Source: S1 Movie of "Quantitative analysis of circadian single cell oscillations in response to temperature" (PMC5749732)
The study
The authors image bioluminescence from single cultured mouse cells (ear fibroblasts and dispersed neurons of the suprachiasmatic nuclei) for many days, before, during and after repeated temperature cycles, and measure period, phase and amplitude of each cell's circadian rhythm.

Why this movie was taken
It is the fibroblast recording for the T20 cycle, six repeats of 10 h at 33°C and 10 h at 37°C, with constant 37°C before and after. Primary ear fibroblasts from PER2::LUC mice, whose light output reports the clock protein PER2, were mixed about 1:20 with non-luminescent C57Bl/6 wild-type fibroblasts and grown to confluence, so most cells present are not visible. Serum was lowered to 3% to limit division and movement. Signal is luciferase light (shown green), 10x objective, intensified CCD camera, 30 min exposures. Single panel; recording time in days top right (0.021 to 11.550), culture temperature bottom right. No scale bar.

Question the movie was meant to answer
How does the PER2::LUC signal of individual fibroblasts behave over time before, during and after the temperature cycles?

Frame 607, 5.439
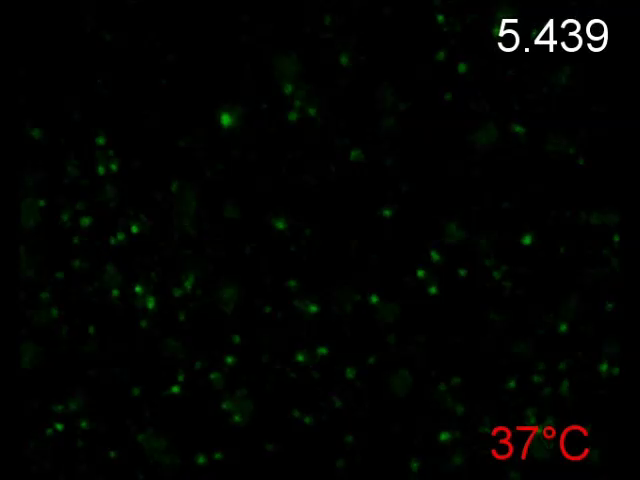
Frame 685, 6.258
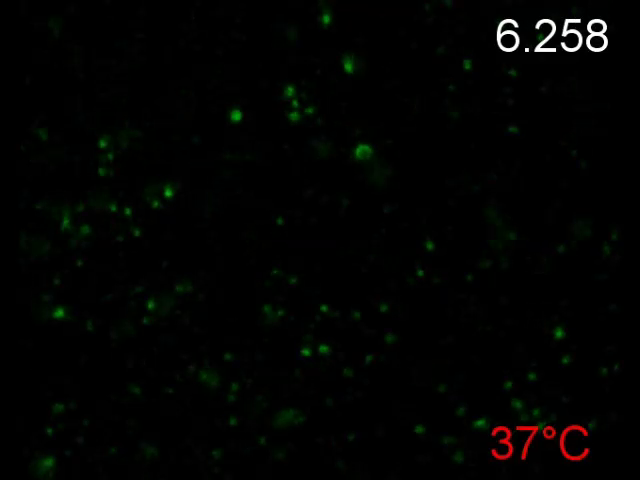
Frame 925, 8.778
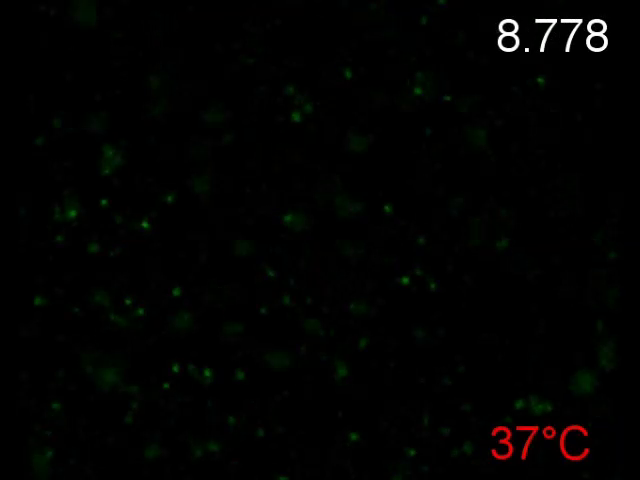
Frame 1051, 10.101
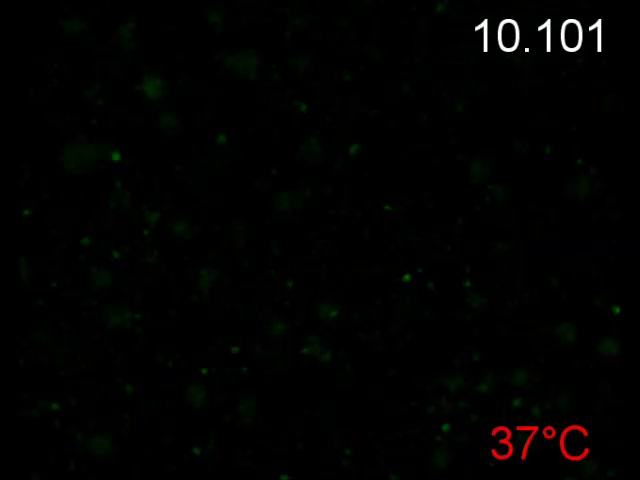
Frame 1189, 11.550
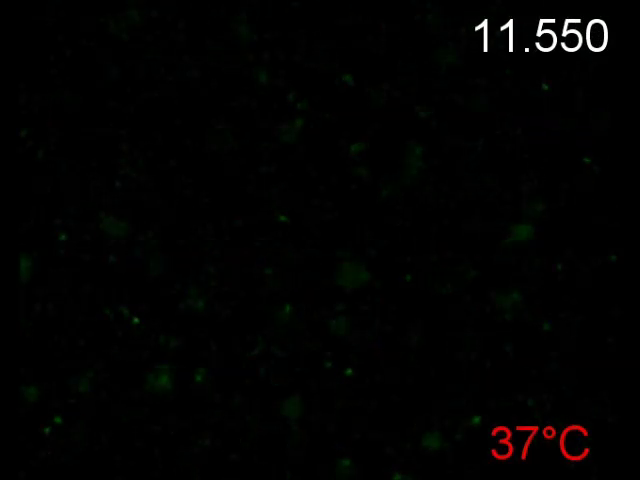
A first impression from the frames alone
Out-of-phase cells reappear in the first warm trough, as if cold had hidden them. At 8.568, in the last cold trough, almost no compact cell remains, as at 5.943 and 7.602. At 9.240, in the first trough at 37°C and less than a cycle later, several compact cells glow, including a bright one at the lower left and a crescent-shaped one in the upper middle. Free drift over half a cycle seems short to create such large phase differences (inference). Some laggards may have persisted during cycling while 33°C lowered their PER2 or luciferase output, so the cold phase would overstate entrainment (masking). Measured tightness of peaks during the cycles could be partly affected too.

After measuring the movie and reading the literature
Some late cells already glowed in the cold
Just after the temperature cycles ended some cells glowed out of step, but the contrast with the last cold trough comes mainly from comparing different stages of the cycle, and 4 of the 17 glowing spots were already running late before release; whether cold dims such late cells remains untested.

The tests that would settle masking, a constitutive reporter and a skipped cooling, do not exist in this paper, and comparing cells with themselves in cold and warm gave only 2 cold cases. A modest dimming by cold therefore stays open.

What can be settled is the contrast itself. The first reader saw almost no compact cells late in the last cold phase and several in the first warm trough. The cells at 9.240 d are real: 17 spots. But population peaks fall at 8.02 and 8.88 d, so 8.568 d is a true trough and 9.240 d is still on the falling side. At the same 0.36 d after a peak, 0.22 of the peak count remains in the last cold phase and 0.21 after release. At the true minima 4 spots exceed 15 in both; two very bright spots are the remaining difference.

Of the 17 spots, 4 were already at least 3 h late one cycle earlier, 4 were closer to the majority, and 9 could not be matched. Similar losses occur in earlier cycles, so the unmatched spots say nothing about hiding. The brightest, cell A, lagged 4.6, 6.6, 8.6 and 9.1 h over four cycles. A and its neighbour B are visible at 33°C at 7.58 d. The reader was right that laggards persisted, at least in these 4, but cold had not removed A and B from view one cycle earlier. Lengthening of linked intervals from 20.8 to 24.3 h and weakening clustering fit free-running after release.

Several measurements lean the other way. A and B peaked at only 13 and 20 in cold phase 6 after 61 and 67, and A then reached 79. None of 20 events inside cold phase 6 exceeded 21, whereas late peaks after release reached 74. The first cold phase had the lowest median amplitude of its neighbours, though not significantly (p=0.23). Against strong masking, that phase kept a usual peak rate (34 vs 27-49), spots reappear before rewarming, light passes the switches without an abrupt step, and S2 cells peak as brightly at 33°C. Amplitude noise in such cells is large (CV 37%, PMC3315561).

The paper already claims absence of masking and only partial entrainment, with outlying cells in Fig 2C. The titled finding is a frame-choice artefact over ordinary partial entrainment and dephasing; what is left is a note on two cells.

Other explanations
1. Cold dims or hides late peaks (about 20% as a material contributor). DECISIVE TESTS NOT AVAILABLE: constitutive luciferase at 33/37°C, and a skipped cooling. The own-cell amplitude test was run but lacks power: only 2 linked peaks fell in the cold, ratio to the previous peak -0.51 log2 vs -0.33 for 102 warm ones, p=0.97. For: A fell from 61 to 13 and returned at 79, B fell from 67 to 20; cold phases 3-6 hold only 3, 2, 6, 8 peaks (>12), medians 13-22, against 8 with median 27 in the equal window after release; PER2::LUC is reported to respond directly to temperature (PMC3792033). Against: first cold phase, cells unsynchronised, 34 peaks vs 27-49 in five equal baseline windows, amplitude p=0.23 although its median, 23, is the lowest (26-38 before); from cold phase 3 on, spots reappear before rewarming (5 to 37 between 8.57 and 8.69 d); whole-field light changes about -9% and +10% in the hour after cooling and warming, following slopes already present; S2. An in-phase cell also nearly skipped a peak (51, 8, 37), and amplitude CV is 37% in PMC3315561.
2. Purely post-release dephasing (about 5%): excluded for A; possible for in-phase or unmatched spots.
3. Noise, hot pixels, splices: unlikely for the bright spots, which last many frames and mostly recur; (22,350) is a single flare. Kalman filtering and black clipping limit timing and faint cells.

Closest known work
Nearest: PMC5749732 (source, opened): same recording; reports partial entrainment, period lengthening on release, and denies masking. What is left as new is only the description of two late cells with weak peaks in cold phase 6, not a general result.
PMC3315561 (opened, passages): PER2::LUC fibroblasts oscillate independently, mean period 24.9 h, amplitude CV 37%, damping by desynchronisation; constant temperature only.
PMC3792033 (opened, passages): temperature cycles entrain rat fibroblasts (Bmal1-dLuc), and states Per2:LUC responds directly to temperature; population level.
PMC12341955 (opened, passages): model of fibroblast clocks synchronising under temperature cycles and desynchronising after; no imaging.

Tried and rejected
Whole-S2 counts with the main mask failed on the labels; remasking still caught clock digits at y=74, so positions were listed and those removed by hand. The compact-spot step test is dominated by the circadian slope and cannot separate a small direct effect. The own-cell cold/warm amplitude ratio had only 2 cold cases. Most of the 20 events inside cold phase 6 are faint (8-21) and have no linked partner before or after, so they do not identify masked cells. Back-tracking lost 9 of 17 spots. S3 says little about fibroblasts. Searches for direct cold effects and for non-entrained single cells gave no closer case.

